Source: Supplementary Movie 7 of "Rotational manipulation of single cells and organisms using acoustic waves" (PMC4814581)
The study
The authors trap air microbubbles in sidewall cavities of a microfluidic channel, drive them with sound from a piezoelectric transducer, and test what the oscillating bubbles do to nearby particles, cells and small animals.

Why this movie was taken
To follow a single C. elegans egg beside a 70 µm wide (nominal) microbubble while the excitation frequency is swept from 60 to 90 kHz. Single panel, transmitted light, top view, no fluorescent marker. The channel (nominally 120 µm wide, 100 µm deep) runs horizontally; the dark-rimmed bubble sits in the cavity in the lower wall. Scale bar 50 µm. No clock is printed; frame rate, voltage and the frequency at each frame are not given.

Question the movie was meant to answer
How do the egg's position, orientation and motion behave during the frequency sweep?

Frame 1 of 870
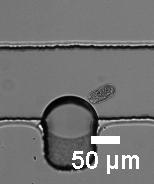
The system is probably a single C. elegans egg, a passive passenger in fluid beside a trapped gas bubble. In this species a stiff, chitin-containing eggshell with an inner permeability barrier encloses the embryo. An older embryo can twitch inside the shell, but an egg has no means of swimming, so any travel or turning of the whole egg has to come from outside forces. When sound drives such a bubble, its surface oscillates. This pulls nearby objects inward by a scattering (radiation) force and stirs steady vortices, whose shear can turn them. The frequency sweep asks how the egg's position, orientation and rotation change as the bubble's oscillation amplitude and mode change.

The egg now lies on the bubble's shoulder, one pole at or very near the gas-liquid surface and the other pointing out into the channel, so its long axis runs roughly radially. It is about 50 µm long and half as wide, typical of C. elegans, and its outline looks intact. The coarse granular texture is consistent with yolk and lipid granules, but cell boundaries are unresolved, so I cannot stage the embryo or say whether it is alive. One still frame cannot show whether the sound is on; the contact could reflect acoustic trapping, adhesion or simple placement.

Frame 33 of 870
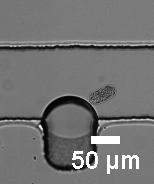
The egg stays parked on the bubble's shoulder, inner pole still at or near the gas-liquid surface and long axis still roughly radial, so it neither orbits the bubble nor turns appreciably in the viewing plane. What changes, gradually, is the view of its contents. The coarse granules give way to a finer, differently arranged speckle, and the smooth rim around the outer pole becomes less distinct and more angular. The bubble and channel walls stay equally sharp, which argues against a refocus of the microscope.

The egg has probably rolled slightly about its long axis, or tilted or shifted in depth, bringing different yolk granules and a different part of the shell into focus. Weak streaming or a changing radiation force could do this, but no granule can be followed across the egg, so a sustained spin is not shown. Embryo movement inside the shell is a less supported alternative. Whether sound or adhesion holds the egg remains unresolved.

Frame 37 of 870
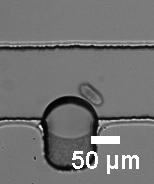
The egg abruptly gives up its radial pose: within four frames its long axis swings by about 70° and its long flank comes to face the bubble. It is smeared and already near-tangential by frame 35, then sharply outlined at frame 37, its centre now about 10 µm closer to the gas surface and already sliding up toward the crown. A stiff-shelled egg cannot make this jump itself, so the sound probably came on or the sweep reached a strong bubble response. The attractive radiation force and streaming torque would then draw the egg in and turn its flank to the gas surface. The bubble's outline does not visibly change, as expected if its oscillation is too small or fast to resolve.

The granules vanish into a smooth interior behind a distinct rim, while egg length is nearly unchanged. The egg probably moved to another depth, perhaps toward mid-channel; fast rolling about its long axis could also blur the contents, but no rotation can be followed. Firm adhesion of the inner pole, left open earlier, now looks unlikely.

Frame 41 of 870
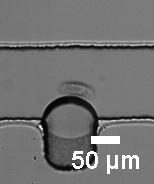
The egg keeps sliding along the bubble, from its shoulder toward its crown, with its flank facing the gas surface. Its centre moves about 7 µm between frames 37 and 39, then nearly 20 µm more by frame 41, while its long axis turns by about 30° to lie nearly parallel to the channel. Because the axis turns with the curve of the bubble, the egg is travelling around the surface rather than spinning in place.

Attraction toward the oscillating bubble probably keeps the egg close while lopsided streaming drags it sideways, perhaps as the sweep changes the bubble's mode. The slide follows directly on the swing, so the flank-on pose on the shoulder was only passed through, and fixed adhesion becomes still less likely.

The egg looks smeared, with a faint trailing end, so it is probably still moving at frame 41. Its apparent lengthening and inner compartments are probably motion blur, not shell stretching or cells.

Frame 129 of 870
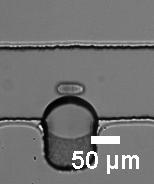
The egg comes to rest on the crown of the bubble. It covers the last 10 µm of its slide by frame 43, where it is sharply outlined, centred over the bubble with its long axis parallel to the channel and its flank within a few micrometres of the gas surface. It then holds that pose through frame 129, wandering by only 1-2 µm. It is again about 48 by 22 µm, so the lengthening at frame 41 was indeed motion blur and the shell kept its shape.

The crown is probably a stable trap: radiation force pulls the egg inward, while sideways streaming from the two flanks balances there. If the sweep is running, this balance tolerates the frequency change so far. A silent bubble with a resting or stuck egg would look similar.

The contents remain smooth and nearly symmetric about the long axis, with only flicker-sized differences. Rolling about that axis could average the granules this way, but so could defocus, so spin remains unproven.

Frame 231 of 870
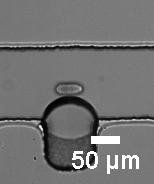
The egg stays trapped on the bubble's crown, its flank a few micrometres from the gas surface and its long axis parallel to the channel, while its resting point creeps about 2 µm along the crown. This slow, one-way drift leaves the gap and orientation nearly unchanged. A small shift in the balance between streaming from the two flanks, perhaps as the sweep proceeds, could move the egg this way, although slow background flow could too. The creep makes firm sticking less likely, but does not prove that the sound is on.

The contents never return to the coarse granules of the first frame. A faint line across the egg gives way by frame 231 to several fine bands, all perpendicular to the long axis. Granules carried around that axis would smear into such bands, so fast rolling gains some support. Defocus and compression remain alternatives, and no granule can be followed through a turn. The bands should not be read as cell boundaries or division.

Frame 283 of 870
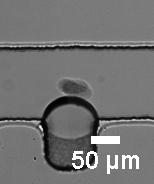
The crown trap holds until about frame 279, then gives way. Before that the egg creeps a further 3-4 µm along the crown, with its gap, orientation and banded contents nearly unchanged. At frame 281 its trailing end is smeared, and by frame 283 it has jumped about 15 µm the opposite way and tilted by about 20°, so that its leading pole dips along the bubble's curve.

Its optical contrast reverses on the way: the dark rim and bright interior fade to an even grey at frame 281, then become a pale halo around a dark, streaky interior at frame 283, while the bubble stays sharp. The egg has therefore probably moved in depth, through the focal plane, and its enlarged double outline suggests movement during the exposure rather than a swelling shell or separating embryo.

The sweep probably reached a frequency where the bubble's oscillation, and hence its streaming, changed enough to upset the balance, although sound switching off could also release the egg. The departure makes adhesion at the crown unlikely. The blurred frames cannot distinguish tumbling, in-plane rotation and simple displacement.

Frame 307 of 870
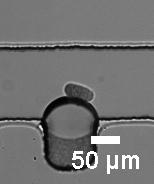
The egg settles into a new resting place on the bubble's shoulder, slightly closer in than its crown position. By frame 285 it is sharply outlined, about 50 by 22 µm and roughly 5 µm nearer the bubble than at frame 283. It then holds there through frame 307, its long axis tilted about 17° along the curve and its inner flank overlapping the dark rim in projection. The doubled outline at frame 283 was therefore motion during the exposure, and the shell kept its shape.

The granules are visible again, and their pattern is replaced from one view to the next, even two frames apart, while outline and bubble stay steady. It runs through dense speckle, a few bright spots, a smoother interior and faint cross-bands. The egg is probably rolling quickly about its long axis in the bubble's streaming, although compression could contribute, and neither direction nor rate can be read yet. Embryo movement inside the shell is a less likely cause of so complete and rapid a change. The contrast stays reversed, consistent with a lasting change in depth. Capture close to the bubble makes a sound switch-off less likely; the sweep has probably moved the trap.

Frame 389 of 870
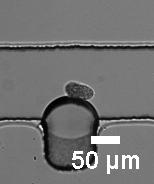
The shoulder trap holds, and the egg rolls about its long axis more and more slowly. It stays beside the bubble with its flank toward the gas surface and its long axis tilted about 15-17° along the curve. It neither orbits nor tumbles end over end, and its small back-and-forth shifts of 1-2 µm, outward at frame 389, show no lasting drift.

The granules, probably yolk and lipid, come back in the same arrangement at regular intervals. A smooth view recurs at frames 307, 313 and 319, and a dent in the outer flank at frames 311 and 317, about every 6 frames. The return takes about 15 frames by frames 331-361 and roughly 20 by the end; frames 361 and 383, for example, show nearly the same pattern. Repeated return of whole patterns, with a lengthening interval, fits a roll that slows as the bubble's streaming weakens or changes with the sweep, and it argues against compression or embryo movement. Granule contrast also grows, as expected if a slower roll smears them less. The earliest rate is the least certain, because a faster roll could mimic a 6-frame return. The roll's direction stays unknown, and neither hatching nor cell division is shown.

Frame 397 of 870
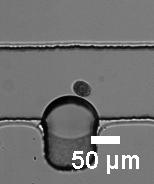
The egg now pitches end over end out of the viewing plane, so we look increasingly down its long axis. Its projected length falls progressively from about 50 to 40 and then 32 µm, while its width stays near 25 µm. A stiff eggshell should not shorten this way, so foreshortening explains the change far better than shrinkage or embryo contraction. For a rigid 50 by 25 µm egg, the final outline implies a tilt of roughly 60°. The granules' faintly concentric arrangement fits a nearly end-on view.

The egg stays beside the bubble's shoulder, but its centre shifts about 5 µm outward and sideways, clearing the dark rim. The sweep has probably changed the bubble's oscillation so that streaming with a vertical component now torques the egg, while radiation force keeps it close. Rolling about the long axis alone cannot produce this shortening. Frames 396 and 397 look alike, so whether the egg pauses or continues into a full tumble is not yet shown, nor which pole rises.

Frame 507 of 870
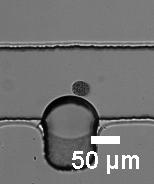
The egg tumbles end over end beside the bubble's shoulder rather than pausing end-on. Its outline rounds to nearly its own width six times, near frames 399, 412, 431, 452, 477 and 508, and stretches back to about 50 µm in between. A stiff shell turning in and out of the viewing plane explains this; contraction does not. The end-on views come steadily farther apart, from about 13 to 31 frames, so the tumbling slows, probably as the sweep weakens or redirects the streaming torque.

Each outward tilt is slow and each return takes only about 4-8 frames. During the slow part the downslope end looks paler than the crownward end, strongly and weakly in strict alternation from one tilt to the next. The two poles therefore seem to differ optically and to trade places at every end-on view, which means completed half turns rather than rocking.

As the egg shortens, its projected axis steepens from near the bubble's tangent to 25-30°, and its centre slides about 10 µm down the shoulder and back, so the turning axis is oblique. Streaming shear with a vertical component probably drives it while radiation force holds it in place. The sense of rotation and the embryo's own activity are not revealed.

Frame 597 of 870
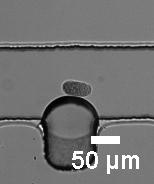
The egg keeps tumbling end over end, passing through its slowest half turn and then speeding up. From nearly end-on at frame 508 it reaches full length by frame 517, tilts out very gradually (about 43 µm long at frame 537), and is end-on again only near frame 546. Later end-on views come near frames 569, 583 and 594, so each half turn shortens from about 37 frames to 23, 14 and then 12. Full length returns each time, most recently at frame 597. The steady width of about 25 µm still points to a rigid shell, and the paler downslope end still alternates between strong and weak from one tilt to the next, as expected if the poles keep trading places.

The foreshortened axis points some 15-20° more steeply downslope than the bubble's tangent, and the egg's centre swings along the shoulder by about 8 µm in the slowest cycle and about 13 µm in the latest ones. The turning axis is therefore oblique or wobbling. In simple shear, elongated particles can wobble in this way, and uneven streaming could produce it here while radiation force keeps the egg close. The slowing and recovery probably follow the sweep, but the frequency is not shown. The sense of rotation and any embryo movement remain unresolved.

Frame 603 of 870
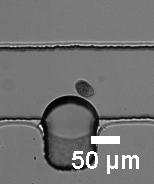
The egg pitches out of the viewing plane again, and this time one swing can be followed stage by stage. Its projected length falls steadily from 50 µm through roughly 47 and 43 to 36 µm, while its width stays near 25 µm. For a rigid shell that means a tilt of about 50-55° within six frames.

As it pitches, its centre shifts about 13 µm down the shoulder. The crownward pole makes most of that move while the downslope pole stays almost in place, so tilting and sliding appear coupled. The projected axis also steepens from nearly parallel to the bubble's tangent to about 25° steeper, repeating the earlier foreshortened poses and supporting an oblique, wobbling turning axis.

Uneven streaming shear probably turns the egg as radiation force keeps it close. The granules now form curved bands, as expected in a more end-on view, not evidence of cell division. Which pole rises, and whether the turn completes, remain unknown.

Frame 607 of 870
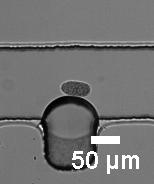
The egg swings back into the viewing plane and moves up to near the bubble's crown. It is still short at frame 604, about 32 µm, but has already shifted crownward, and its crownward end is smeared while its downslope end stays sharper. By frame 607 it is crisp and about 50 by 25 µm, with its centre roughly 15 µm back toward the crown and its flank close to the gas surface. The downslope pole barely moves after frame 604, so the lengthening comes almost entirely from the crownward pole sweeping down or up into view.

At frame 604 the egg's axis is already nearly parallel to the channel, whereas at a similar length on the way out it pointed steeply downslope. It therefore did not simply retrace its path, which favours completion of a half turn over rocking, although blur limits this. Streaming shear probably drives the turn while radiation force prevents escape.

A darker seam now separates two granular halves, but its appearance within a few frames reflects the changed view and is no evidence of cell division.

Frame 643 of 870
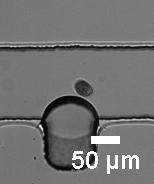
The egg keeps tumbling end over end, now quickly and regularly. It is end-on near frames 615, 625 and 635, back at about 50 µm by frames 617, 627 and 637, and strongly foreshortened again, at about 35 µm, by frame 643. At frames 615 and 625 the outline is almost a circle matching the egg's own width. A stiff ellipsoid does this only when its long axis stands near vertical, so each tumble reaches vertical. Each half turn takes about 10 frames, so a full turn takes about 20, and the timing hardly varies.

Tilt and position stay coupled. The centre sits 6-10 µm downslope of the crown when the egg lies lengthwise but about 23-25 µm when it is foreshortened, while the downslope end moves much less. Streaming shear probably sets this cycle as radiation force prevents escape.

The downslope end again turns strongly paler in every second outward tilt and only weakly in those between. The poles therefore seem to exchange places at each end-on view, as in continuous rotation and not in rocking. Which pole rises is still unknown. The changing granules reveal no embryo activity.

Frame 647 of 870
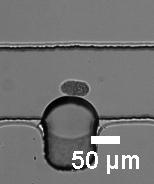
The egg swings rapidly back into the viewing plane and up toward the bubble's crown, repeating almost exactly the return stroke of frames 603-607. It starts foreshortened, about 35 µm long and pointing steeply downslope. At frame 644 its crownward end is drawn into a smear while the downslope end stays sharp, and by frame 647 it is crisp and about 49 by 25 µm. Its centre moves about 14 µm crownward, but the downslope pole shifts only about 6 µm, so the egg seems to pivot near that pole.

The same coupled poses in the same order strengthen the case for a recurring tumbling cycle, probably paced by uneven streaming shear while radiation force keeps the egg beside the bubble. The smear suggests this stroke is faster than the outward tilt; elongated bodies in shear also turn unevenly. Coarser granules in the downslope half reflect the new view, and the embryo shows no activity of its own.

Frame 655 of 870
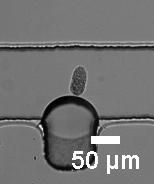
The egg breaks out of its tumbling cycle and stands up on one pole, its long axis nearly radial to the bubble. The interval begins like the earlier outward tilts. By frame 651 the egg has foreshortened from about 49 to 43 µm and shifted downslope, pointing roughly 30° down from the channel axis. By frame 653 it is smeared and points outward instead, its axis turned by about 70° if it took the shorter route. At frame 655 it is sharp and about 51 by 25 µm, so it lies in the viewing plane, its inner pole at or near the gas surface just downslope of the crown.

Such an abrupt change suggests that the sweep reached a different bubble oscillation whose streaming torque swung the egg out, while radiation force still drew one pole inward. Sound switching off is also possible, since this pose resembles frame 1. Repeated tumbling therefore depended on a balance that has now changed. The blur hides which of the two poles swung inward, and nothing indicates that the embryo moved itself.

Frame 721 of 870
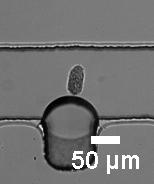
The egg stays standing on one pole beside the bubble's crown, so the upright pose is a new lasting trap rather than a passing stage of the tumble, and it now spins about its own long axis. Its length holds near 50 µm, with no renewed pitching out of the viewing plane. Its lean first grows from about 10° to nearly 20° as it slides about 5 µm downslope by frame 661. It then straightens to about 9° as its centre creeps some 9 µm crownward by frame 721, keeping its axis nearly radial.

A small nub on the shell's outer shoulder works as a marker. It stands out on the downslope side near frames 663, 675, 689, 706 and 721, and about midway between these times (frames 669, 681, 697 and 713) it shows on the opposite side. The granule pattern returns at the same interval, which lengthens from about 12 to 16 frames. Half a cycle apart, the granules tend to show their mirror image, as a half turn should give in transmitted light. Full turns explain this much better than rocking. The nub is probably a shell irregularity or attached debris. Streaming torque must therefore still act, so sound switch-off at the stand-up now looks unlikely. The sense of the roll is unknown.

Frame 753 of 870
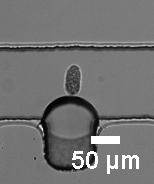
The egg remains trapped on one pole beside the bubble and creeps toward the top of the crown, its centre moving about 5 µm while its lean falls from roughly 8° to about 4°. Lean and position change together, so the long axis stays close to radial, as if the inward radiation force keeps aligning the egg with the gas surface while the sideways streaming balance shifts, probably as the sweep proceeds. The length stays near 50 µm and the inner pole stays at or near the bubble, so end-over-end pitching has not resumed.

The roll about the long axis continues at about one turn per 16 frames. The nub is in profile on the downslope side near frames 722, 737 and 753, and on the opposite side near frames 729 and 745. The granules return to nearly the same pattern after 16 frames and tend to show its mirror image after 8. Rocking would run each pattern backward, which is not seen, so these are full turns. Their sense cannot be read. The embryo shows no activity of its own.

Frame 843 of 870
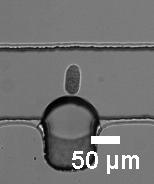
The egg stays trapped upright on one pole beside the bubble's crown while its roll about the long axis first slows a little and then becomes much faster. Its length holds near 50 µm, its lean stays within a few degrees of upright, and its centre shifts only about 1-2 µm, so it neither pitches nor escapes.

Until about frame 775 the granules are coarse and contrasty, and each pattern returns after about 20 frames; frames 753 and 773, for example, look nearly alike. By frames 785-811 a pattern returns every 4 frames and tends to appear mirrored 2 frames later, with the nub's notch alternating between the two shoulders. That is about one turn per 4 frames, or possibly faster. After this no return can be followed, and the granules fade to little more than half their earlier contrast, with faint cross-bands by frames 813-843. Granules carried quickly around the axis would smear this way, while the outline of a nearly axisymmetric shell stays sharp. Stronger streaming as the sweep proceeds probably speeds the roll while radiation force holds the inner pole near the gas surface. A slight depth change or compression could add to the fading. The embryo shows no activity of its own.

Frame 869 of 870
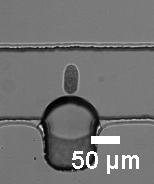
The egg finishes the recording still trapped on one pole, having crept about 3 µm to almost the very top of the bubble's crown. The drift is gradual and its lean falls to about 2-3°, so the long axis stays nearly radial as the inward radiation force and the sideways streaming balance shift together, probably with the sweep. Its outline remains about 50 by 25 µm with a narrow gap to the gas surface, so neither pitching nor escape resumes.

The granules stay faint, at little more than half the contrast they had in the slow roll, and nothing suggests that the roll has slowed enough to resolve them again. The faint cross-bands, lengthwise streaks and small ring near the outer pole change too weakly to follow a turn. They could be smeared granules, but compression edges and a small depth change could also produce them. The roll may therefore still be fast, but its rate can no longer be read.

Over the movie, the egg occupied distinct traps, lying along the bubble, tumbling, then standing and spinning on one pole, consistent with changing bubble oscillation. Embryo viability and the frequency of each transition remain unknown.

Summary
A *C. elegans* egg cannot swim, so outside forces must account for its travel and whole-body turning. In bubble acoustics generally, radiation force draws objects toward an oscillating bubble while streaming drags and turns them; neither is seen directly here. The egg began with one pole at or near the gas surface (frames 1-33), swung flank-on by frame 35, and slid without a pause to the crown by frame 43. It lay there, creeping a few micrometres, until about frame 279. By frame 283 it had jumped about 15 µm, apparently also in depth, then rested on the shoulder (285-389), rolling about its long axis ever more slowly. From about frame 390 to 651 it tumbled end over end, with about 15 end-on views. Each half turn lengthened from about 13 to 37 frames (near 508-546), then shortened to about 10. About frame 652 it swung out and stood on one pole, spinning about its long axis and creeping to the top of the crown by frame 869. The shell kept its shape, and no embryo activity was identifiable.

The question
The movie answers this largely. Position and orientation are clear: the egg stays near the bubble but moves between pole-on (1-33), flank-on at the crown (43-279), flank-on at the shoulder (285-389), tumbling (about 390-651) and upright pole-on (655-869). The rotation axis changes too. On the shoulder the egg rolls about its long axis, one turn taking about 6 and later about 20 frames. It then turns end over end about an oblique axis. These are completed half turns, because a paler end alternates strictly from one tilt to the next. Upright, it rolls again, one turn taking 12-20 frames until about frame 775 and about 4 by frames 785-811, with the nub and mirrored granules as markers. Rolling at the crown, the rate after about frame 815 and the sense of every rotation are unknown. Without frequency labels, frame rate or a sound-off control, no transition or speed can be assigned to a frequency, and the sweep as cause remains an inference.

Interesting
The eggshell held about 50 by 22-25 µm through abrupt swings, apart from blur and foreshortening. This fits a stiff shell resisting streaming shear (fairly sure for gross shape), but says nothing about viability or the inner permeability barrier. Hatching rates and dye exclusion, with sound-off controls, would test both.

Tumbling slowed about threefold and then recovered, while rolling slowed before it and sped up sharply at the end. Rotation speed may therefore follow separate bubble resonances (moderate confidence for the speeds, low for the cause). Recording the drive frequency with each frame, and sweeping both up and down, would test this.

The two poles looked different in alternate tumbles, and a nub on one shoulder turned with the shell (655-811). The pole difference could reflect uneven yolk or the embryo's axis; the nub could be debris or a shell irregularity (low confidence). A seam at frame 607 and a small ring at frame 869 could be a cell boundary and a nucleus or polar body, but changing view, focus and compression could produce both (very low confidence). Membrane and histone markers, imaged by fast volumetric microscopy, would identify them, stage the embryo and mark its poles.

